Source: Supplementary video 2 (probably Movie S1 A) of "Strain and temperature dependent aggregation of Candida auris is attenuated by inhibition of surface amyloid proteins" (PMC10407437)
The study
The authors compare eight clinical isolates of the yeast Candida auris, four that clump strongly and four that clump weakly, using genome sequencing, gene expression, surface assays and live imaging.

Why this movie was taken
To follow budding yeast growing in a microfluidic chamber. The caption covers two movies: A, isolate NCPF 8977 (strongly aggregating), and B, NCPF 8985 (weakly aggregating). By file order this is probably A, but no label in the frames shown confirms it. Single panel, Calcofluor White channel (shown cyan), widefield fluorescence. The dye labels cell wall chitin, including the chitin-rich septum between mother and daughter cell. Cells grow in YPD medium with 1 µg/ml dye, at 30 °C according to the methods. Images were taken every minute for 8 h; no clock is visible in the frames shown, and the file has repeated frames, so the time per frame is unsure. The caption gives a 5 µm scale bar, not visible in the frames shown.

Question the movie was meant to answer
How do cells of this isolate bud and divide, and what happens between mother and daughter cells over time?

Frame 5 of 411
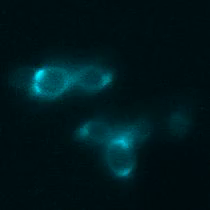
These are budding yeast cells, each enclosed in a glucan, mannoprotein and chitin wall. In well-studied yeasts, a mother builds a chitin ring at the bud neck, then closes the neck after mitosis with a chitin primary septum flanked by secondary septa. Daughter-side chitinase and glucanases then dissolve the join, leaving a chitin-rich bud scar on the mother and a fainter birth scar on the daughter. If that digestion fails, siblings stay attached and growth alone makes a clump. The movie can test whether this isolate clusters that way, rather than by separate cells sticking together.

The cells already carry chitin from earlier or ongoing divisions. Calcofluor White outlines their walls weakly but concentrates at poles: two patches at the outer end of the larger upper cell, one at the far end of its partner, and both ends of the oval lower cell. This suggests budding sites at the poles. The lower cell's upper patch lies against dimmer neighbours, so it could be a septum; free-end patches are more likely scars, or sites of small buds. The upper pair meets without a bright chitin band, so one frame cannot tell whether they are mother and daughter or merely touching. Some neighbours are faint, probably partly out of focus.

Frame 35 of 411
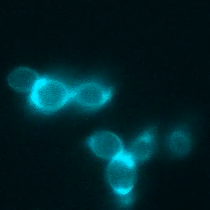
The cells stay grouped while their walls take up more Calcofluor White. Brightening happens in nearly every cell, along side walls as well as poles, so it probably reflects dye loading more than a burst of chitin synthesis; sharper focus also makes some cells clearer.

The large upper cell's outer chitin patches were not at a free end, as I first read them: they face a weakly stained, rounded cell, faintly present from the start. That contrast fits a mother carrying chitin from bud necks or scars beside a younger daughter with a newly made wall. The daughter has shifted angle relative to the mother without leaving it, so the contact may be a flexible hinge. A narrow stained link now marks the upper pair's junction, favouring incomplete separation, though adhesion remains possible.

In the lower group, two cells meet the oval cell at its chitin-rich upper pole. A dim protrusion appears beyond its lower chitin crescent, probably a new bud. No contact has visibly been released.

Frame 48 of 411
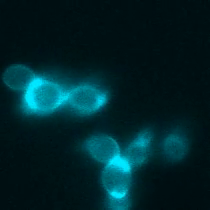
The oval cell is enlarging a bud beyond its lower chitin crescent, so I am now more confident that this pole is a bud neck and not only a scar. The dim protrusion there widens and reaches the edge of view, while the crescent stays on the mother's side. The weak stain of the outgrowth fits the pattern in other budding yeasts, where a bud's young wall is low in chitin and the neck is rich in it.

Its right-hand neighbour is budding too: a small tip pushes out from its far end, with a chitin patch across the base. The left-hand neighbour's outer chitin patch fades into a faint haze, possibly a new bud out of focus.

In the upper chain, the daughter, mother and partner turn slightly together, keeping nearly the same angles. Shared movement fits cells still joined through their walls, though adhesion could do the same; no further hinging is evident. The mother's crescent and the link to her partner look broader, but softer focus could explain that. No cell has separated.

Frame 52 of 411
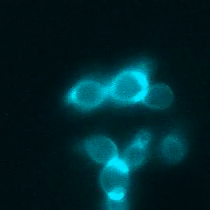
The upper three cells have swung round by roughly half a turn as one unit, and none came loose. The weakly stained daughter still faces the mother's chitin crescent, the partner still holds her other side, and the partner's free-end patch still points outward. The bend of the chain is also nearly the same. *C. auris* yeast cells do not swim, so medium flow in the chamber probably turned them. Keeping order and angle through such a large turn strengthens the case for shared wall at the junctions, though strong adhesion could also resist the flow. It also suggests a stiffer joint than the flexible hinge I proposed earlier.

In the lower group, which kept its arrangement, the oval cell's lower chitin crescent now appears as an oval with a brighter rim, the bud still beyond it. This is probably the neck's chitin ring or septum seen obliquely as the cell tilts; septum completion is possible but not established.

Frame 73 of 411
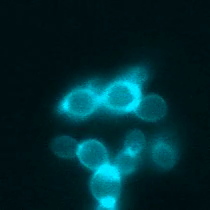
Both cells attached to the oval cell's upper pole now carry buds at their far ends, so the group is extending outward while its older contacts hold. The right-hand neighbour's bud grows steadily from a small knob into a rounded, weakly stained cell, and Calcofluor White concentrates at its neck, as expected for a chitin ring or forming septum.

The left-hand neighbour's earlier haze was indeed a bud: a dim, rounded cell now sits there, with a modest chitin patch at the junction. It appears abruptly as its mother's wall sharpens, so tilt or focus revealed much of its size. Budding away from an attached sibling, with no release, would build a branched cluster by growth alone.

The oval cell's lower chitin oval has narrowed to a compact patch, probably because the neck turned edge-on, so this is no evidence of septum completion. The upper chain remains intact; haze beyond the mother's crescent has broadened, possibly from another bud out of focus.

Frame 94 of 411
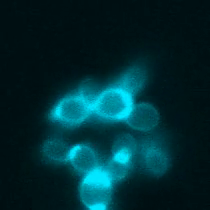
The two cells on the oval cell's upper pole now show much more chitin at their bud junctions, probably because both are building septa as their buds finish growing. Calcofluor White stays fairly steady there at first, then rises quickly late in the interval: a compact patch fills the right-hand neck, and a crescent forms on the left-hand mother's side. Their side walls do not brighten with it, which argues against general dye loading. The near-synchrony would suit siblings of similar age. However, the left-hand bud blurs as the crescent peaks, so tilt or focus may exaggerate the change.

The left-hand crescent resembles the heavier chitin on the oval cell and upper mother, suggesting that such caps form on the mother's side around division. Both buds remain beside their mothers, but it is too early to call that failed separation.

The upper chain also holds together. A faint rounded outline emerges from the haze at the partner's shoulder near the junction, possibly a bud.

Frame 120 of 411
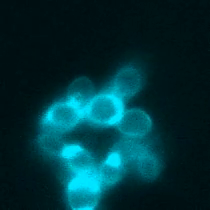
The partner in the upper chain is growing a bud on its shoulder, which confirms the outline I only suspected. The bud gradually enlarges into a rounded, weakly stained cell, and Calcofluor White then gathers at its base, probably marking the neck's chitin ring. It emerges beside the existing junction, so the partner is adding a branch without first releasing its neighbour. Haze beyond the upper mother's crescent also resolves into a rounded cell, probably a second daughter. Two weakly stained cells now flank that crescent, so it may be chitin from successive neighbouring bud sites.

In the lower group, the left-hand neighbour's crescent steadily thickens into a dense cap at its bud junction, while the right-hand patch changes little in size. This fits continued chitin deposition around septation, although the left cell's wall blurs too, so tilt may contribute. Both their buds fade into haze, leaving their attachment unclear, but no cell visibly drifts free.

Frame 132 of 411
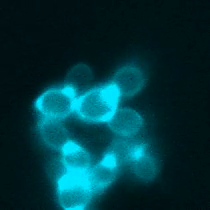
The upper mother now shows a heavy chitin cap against both flanking daughters. Calcofluor White builds gradually from her thin crescent into a thick wedge facing the upper daughter, with a narrower band reaching the other. This fits chitin left at two neighbouring bud necks, possibly with septation at the newer one, but the cell's outline also changes, so tilt is probably exposing more of the cap. The partner's shoulder chitin condenses into a compact neck patch, and its bud stands farther out, still aligned with it.

The lone rounded cell to the right of the lower group, separate from it since the start, is probably budding toward it. A chitin patch gathers on its inner side over the last few images, with a hazy, pale bulge beyond. Sharper focus helps, but the patch lies against this cell, not against the right-hand neighbour's neck, so it more likely marks this cell's own bud than a granddaughter of the lower group. The cluster is therefore forming partly from separate lineages that crowd together.

The left-hand neighbour's probable daughter also clears from the haze, still beside the chitin cap and touching the partner. That contact could be crowding or adhesion rather than shared wall. No cell has detached.

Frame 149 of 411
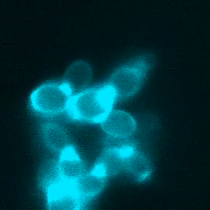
Daughters made earlier are probably now budding in turn, so the cluster is gaining a new generation at its edges while its older junctions hold. The upper mother's outer daughter gradually extends a hazy, tapered outgrowth on the side away from her chitin cap, and Calcofluor White strengthens where it begins. This fits a bud leaving the focal plane, although a cell behind could look similar. Faint haze also appears beyond her other daughter, too weak to call a bud.

The formerly lone outer cell gains a small chitin spot at the end away from its probable first bud, probably a second bud site at the opposite pole. The patch at its inner junction spreads into a bar, from further chitin deposition or tilt.

The left-hand neighbour's probable daughter pulls away from the upper partner, leaving a gap, but stays at its mother's chitin cap. That contact was therefore probably crowding or weak adhesion, whereas mother-daughter junctions resist the same shift. The mother-partner junction also stains more broadly, yet remains closed.

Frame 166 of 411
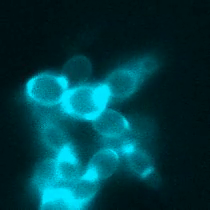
Several daughters are now reaching reproductive age while still in the cluster, so it is branching at its edges without releasing cells. The upper mother's inner daughter, evenly pale at first, gradually builds a Calcofluor White crescent at the pole opposite her mother, facing the faint haze noted there. This is probably chitin at a new bud's neck, with the bud out of focus. The outer daughter's tapered outgrowth resolves a small rounded end, strengthening the case for a bud. The right-hand neighbour's daughter clears from the haze too, still against her mother's chitin-rich neck and with a thin crescent at her own far pole.

The outer cell's second chitin spot widens into a band, and a dim protrusion appears beyond it, making a bud there likely. On its inner side the chitin bar shrinks back to a compact patch, so its earlier spread was mostly tilt or focus. A narrow gap now shows between that patch and the right-hand neighbour's daughter, as expected of separate lineages.

The upper partner pivots slightly against her neighbour yet stays in contact, suggesting a joint with limited give rather than a rigid one. Adhesion could also allow this pivot, but budding away from retained mothers fits incomplete separation better.

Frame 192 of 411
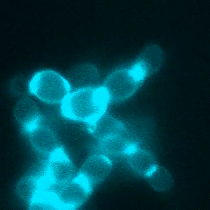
The cluster is entering another round of budding at its tips, with the new cells still held behind their mothers. The outer cell shows this best: its dim protrusion enlarges steadily into a rounded bud, while a narrow Calcofluor White bar persists across the neck, probably a septum seen edge-on. The upper mother's outer daughter likewise carries a clear bud, confirming the one I suspected, and neck chitin then builds quickly into a dense patch as septation probably approaches.

The left-hand neighbour's daughter also has a bud beyond a chitin patch; several cells sharpen as that patch appears, so focus revealed it. A faint cell emerges beyond the upper partner's outer patch, probably another bud.

A small ring-tipped projection now extends from the mother toward her inner daughter, possibly a neck remnant turned into view. On the outer cell's inner side, a full-sized pale cell clears beyond the older patch. It is probably that cell's first daughter, now lying across the end of the inner daughter, so the two families overlap there without any sign of a shared neck. The right-hand neighbour's daughter stays apart from both, still on her own mother.

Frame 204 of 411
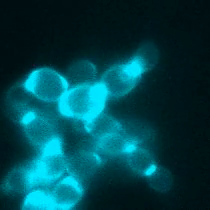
The youngest septum in the outer branch is being reinforced. Calcofluor White at the neck of its tip bud builds steadily from a thin bar into a denser, wider one, while the bud barely enlarges and neither its wall nor its mother's brightens. That favours local chitin deposition around cytokinesis over dye loading. The patch at the end of the left-hand neighbour's daughter also condenses into a bar, but its bud and wall blur meanwhile, so a neck turning edge-on probably contributes.

Halfway through, the lower group abruptly tilts, much faster than growth could move it. The right-hand neighbour turns and a dark cleft opens beside the left-hand neighbour, so their side walls were probably only pressed together. The right-hand cell's chitin cap still faces its daughter, which blurs but shows no clear detachment. The outer branch does not follow this movement, as expected of a lineage that began as a separate cell.

The faint cell beyond the upper partner now merges with the left-hand branch's displaced bud, so I am less sure it is the partner's bud.

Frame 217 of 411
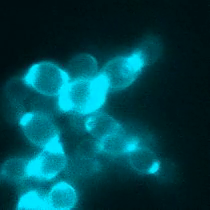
The upper mother and her inner daughter may be coming apart at their old bud neck, the first contact between probable relatives to look open in this movie. Their stained link persists through most of the interval, then breaks late and abruptly as the mother rises with her partner and outer daughter. A dark gap now separates her cap from the small chitin ring, which stays on the inner daughter. This corrects my earlier reading of the ring as part of a projection from the mother: it is probably the daughter's birth scar, or her share of the septum. Slow wall digestion may have weakened the joint until movement pulled it open, but tilt could hide a remaining bridge.

The mother-partner junction stays closed. The right-hand neighbour moves farther from the left-hand one, supporting mere side contact there, while her probable daughter blurs. The outer branch's tip bud fades as its neck bar shortens, most likely by tilting out of focus, so its attachment is uncertain.

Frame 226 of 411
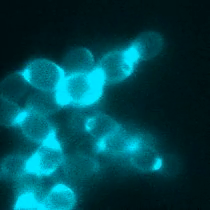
The opening between the upper mother and her inner daughter widens, strengthening the case that this old junction has released. The mother drifts away with her partner and outer daughter, while the small chitin ring stays on the inner daughter and no stained bridge reappears. The other upper junctions move together and hold, so release is selective, perhaps because wall digestion has gone further at that neck.

The outer daughter's broad chitin patch resolves into a dense neck patch, with a clear, weakly stained bud beyond it, and a small ring beside it. The ring appears abruptly as the bud sharpens, so turning or focus probably revealed it. It may mark a next bud site next to the current neck, or a scar from an earlier bud; no bud is visible there.

In the outer branch, the pale middle cell builds a compact chitin patch at the pole away from its probable mother while overall staining stays level, so it is probably preparing to bud in turn. The branch's tip bud faintly reappears beyond its chitin bar, so it had probably not detached. Beyond the partner's outer patch, a pale cell is now distinct from the left-hand branch's bud, reviving my earlier reading that the partner has budded there.

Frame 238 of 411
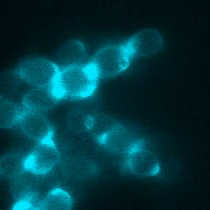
The released junction stays open while the clusters on either side hold together, so separation remains limited to that neck. The upper mother moves farther from the inner daughter, taking along the partner, the outer daughter with its bud, and the pale cell at the mother-partner shoulder, probably the partner's earlier bud.

The inner daughter's chitin ring turns more fully into view, and a faint rounded outline emerges on its far side. My reading of the ring as a birth scar is therefore less secure: it could encircle a new bud neck, although the pale cell may simply lie behind it. Another pale cell clears between the partner and the left-hand branch, with unclear parentage.

Calcofluor White then drops abruptly in almost every cell, which points to illumination or exposure rather than chitin breakdown. The dimmer signal resolves the mother's saturated cap into distinct deposits facing the partner and outer daughter, plus a crescent on the released side, as expected from several bud sites. The outer branch's tip bud fades again, so its attachment remains uncertain.

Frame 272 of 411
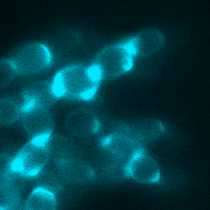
The upper mother and her partner have now separated too, so this isolate can release old junctions, but only after much delay. The contact is still closed at first; the partner then shifts abruptly, the two cells touch only at a point for several images, and a dark gap opens fully toward the end. The mother keeps a massive chitin cap while the partner carries a thin crescent. That contrast would suit a bud scar opposite a birth scar, but the crescent lies where the partner's shoulder bud was attached and could be that bud's scar, so which of the two is the mother stays open. Wall digestion probably weakened the joint before movement parted it. The mother's outer daughter stays attached, as does the pale cell beyond the partner's outer patch, supporting that cell as the partner's bud. The shoulder bud briefly shows a chitin crescent at its far pole, then fades upward out of focus, its attachment unclear.

Beyond the outer daughter's small ring, a faint pale lobe appears, so the ring probably marks a second bud beside the first. The inner daughter's chitin ring narrows to a band at the edge of the pale cell as that cell clears. Ring and cell travel together, favouring a bud neck or scar there. Beside the outer branch, a faint cell with a chitin-marked tip gradually appears, through growth or focus. Staining rebounds briefly and drops again, confirming that the earlier dimming was not chitin loss.

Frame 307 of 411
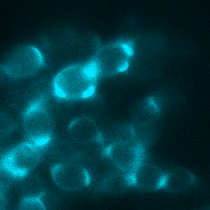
The outer branch is still extending by budding, and its retained cells now form a short chain. Its outermost cell ends in a growing chitin patch, and a faint bud appears beyond it late on and clears quickly into a rounded, pale cell. Focus probably exposed much of its size, but the denser neck patch fits septum building. The neighbouring cell with the chitin-marked tip briefly shows a pale bud too, before both blur.

The upper mother's outer daughter loses sight of her bud, which fades gradually beyond a persistent dense neck patch. No gap opens, so tilt out of focus is likelier than release. The mother-daughter junction holds, while the released partner stays apart and moves slightly farther off. Released cells have not stuck together again, although they have not been pressed back into contact, so this is only weak evidence against adhesion.

The right-hand neighbour's daughter, blurred since the lower group tilted, clears with chitin at both ends, one crescent from before and one newly in view. Neither pole now faces her mother's cap, so their junction has probably opened while out of sight. The pale cell beside the inner daughter's ring gains a crescent at its opposite pole. Both emerge abruptly with better focus, but two-pole chitin again suggests bipolar budding.

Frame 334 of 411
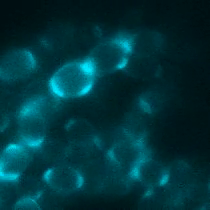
The left-hand neighbour and her probable daughter are sliding past each other, so the neck that filled with chitin early in the movie is loosening, although it has not clearly opened. What looked like one thick Calcofluor White band gradually resolves into two crescents, whose spacing grows by about half: one stays on the daughter's lower pole, the other on the shoulder of the neighbour below as it shifts outward. Each cell therefore carries its own deposit, and the two are similarly strong, unlike the pale birth scar expected on a daughter. This could be an old junction whose halves are parting, but touching bud-scar caps would look the same, and turning also contributes.

The upper mother and her outer daughter remain joined while moving together. Late on, very faint rounded outlines appear beyond both chitin patches on the daughter. The upper one is probably the bud that had faded, arguing against its release; the lower one supports the earlier ring as a second bud site.

A small chitin patch also appears beneath the outer branch, probably a neck or scar on a cell coming into focus. The branch's tip bud blurs beyond its persistent neck patch, so its attachment remains unresolved.

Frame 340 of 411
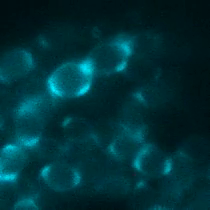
The outermost cell of the outer branch swings abruptly late in the interval yet keeps its neighbours, so this contact bends rather than opens. The cell's inner chitin, previously a patch merged with the neighbouring haze, now shows as a curved crescent along that cell's own edge, facing its inner neighbour. The speed points to tilt or flow, not new chitin. With the neck patch at its other end, this cell has chitin at both poles, and a pale haze still lies beyond that patch, weakly favouring retention of its tip bud. The crescent could be a bud scar or one half of a septum, so whether the two cells still share wall remains open.

In the left-hand branch, the two crescents shift together without moving farther apart, so the loosening I suspected has not progressed. The upper mother and outer daughter also stay joined, while the released partner remains apart. Staining dips and recovers everywhere at once, which is illumination, not chitin turnover.

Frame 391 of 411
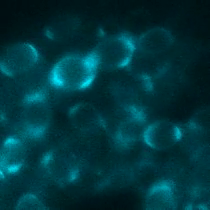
The upper mother's line is still extending as a chain, because her outer daughter has kept the bud I thought might have been lost. A rounded, weakly stained cell clears abruptly beyond the daughter's upper chitin patch, as focus improves, then stays beside it and seems to enlarge modestly. A second pale cell clears beyond her lower patch, with a chitin spot at its own far end, so this daughter probably holds two sibling buds side by side. Mother, daughter and upper bud move together, while the released partner remains apart without re-adhering.

In the left-hand branch, the two chitin crescents hold their spacing at first, then slowly draw apart by roughly a quarter, so the loosening that had paused has probably resumed. The gradual pace would suit progressive wall digestion, although crowding and turning could contribute.

The outermost cell of the outer branch finishes its swing early, then holds its new angle. A faint chitin spot travels with it beyond its neck patch, bordering a pale outline, which makes a retained tip bud more likely. A cell with a heavy chitin cap enters from below, pushed or drifting into view rather than newly budded.

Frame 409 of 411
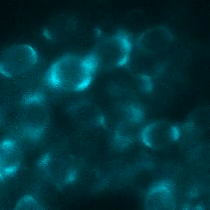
The cluster hardly changes in these last frames, so most retained junctions and open gaps persist. The upper mother and her outer daughter drift slightly together with the dense neck patch still joining them, while the released partner stays apart. The daughter's upper pale bud lags a little behind, leaving a slightly wider dark space beyond her chitin crescent; that could be early loosening, but the shift is small and turning would look the same, so it is not a release.

In the left-hand branch, the two crescents keep drawing apart at about the same slow pace, so that junction is still loosening as the movie ends. The outermost cell of the outer branch keeps chitin at both poles and the pale outline beyond its neck patch. The pale cell in the middle steadily loses one crescent while its opposite spot persists, probably by tilting out of focus.

Overall, this movie favours budding with delayed, selective separation: siblings mostly bud again before their junctions open, and released cells have not visibly re-adhered. Wall digestion itself was not measured, so slow septum breakdown remains an inference.

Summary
*C. auris* grows here by budding from a wall-enclosed mother. Calcofluor White concentrates at bud necks and scars, while young bud walls stay pale. The file holds 96 different pictures, each repeated four or five times, so 8 h means about 5 min per picture. Buds that need about an hour to grow at that rate make this likelier than one picture per minute. Times are approximate.

The starting cells, an upper chain, a lower group and one lone cell, were separate, and several carried polar chitin (frame 5). At frame 52 (1 h), the upper three turned as one unit. By frame 94 (1.8 h), the oval cell's two neighbours carried buds with strong chitin at their necks. Daughters were probably budding by frames 149–192 (2.9–3.7 h) while most family contacts held. The lone cell founded the outer branch, so the branched cluster comes from separate families crowding together as well as from retained daughters.

Separation came late and selectively. The upper mother and her probable inner daughter parted around frame 217 (4.2 h), and she and her partner between frames 247 and 272 (4.8–5.3 h). The right-hand neighbour and her daughter had probably parted by frame 285 (5.5 h), and the left-hand pair slid slowly apart from about frame 310 (6 h). The outer daughter stayed attached to the end (frame 409, 8 h), probably holding two buds. Tilt and focus explain several abrupt changes, so some lineages are uncertain.

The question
The movie answers partly. Cells usually bud away from attached relatives, often at the opposite pole, and chitin builds at the neck (frames 73–94 and 192–204). Mother and daughter often stay together until the daughter has budded, so growth alone can build each family cluster. Some junctions open hours later, leaving chitin caps or crescents behind; at the upper partner and the left-hand pair, these do not show reliably which cell was the mother. Released cells did not visibly re-adhere, but were rarely pressed together again. This favours incomplete, delayed separation within families; adhesion between families was not tested. Both routes are reported for *C. auris*: poor release of daughters (PMC4990711), and adhesin-dependent clumping of separated cells in rich medium (PMC10957086). Septum completion, wall digestion and cytoplasmic continuity were not visible, and no frame confirms the isolate. In the companion movie, also unlabelled, cells likewise stay in a branched cluster to about frame 300 and then spread out, many as single cells or pairs, so delayed release alone may not set the two isolates apart.

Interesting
1. Junction opening may need both wall weakening and force. Two contacts parted abruptly while groups moved, but the left-hand pair drew apart slowly and the outer daughter's held. Confidence: moderate for selective release, low for mechanism. Test: apply stepped flow, with and without added chitinase, and compare mutants in chitinase or separation genes; in *C. albicans*, loss of the chitinase Cht3 impairs separation (PMC12446338). Repeat without dye, since Calcofluor White binds chitin and might itself slow separation.

2. Mothers may record their division history as separate chitin deposits. The upper mother carries three at frame 272, and her outer daughter has two side by side, each later with a pale bud beyond it. This could mean bipolar budding with neighbouring sites reused. Confidence: moderate; live necks and scars look alike. Test: three-dimensional scar staining, with a septin marker for active necks and lineage tracking.

3. Attached siblings may keep similar cell-cycle timing. Chitin rose together at two necks around frame 90, which shared birth timing or nutrients could explain. Confidence: low, from one pair, with possible tilt and signal close to saturation soon after. Test: nuclear and septin reporters across many sibling pairs, compared with unrelated neighbours.

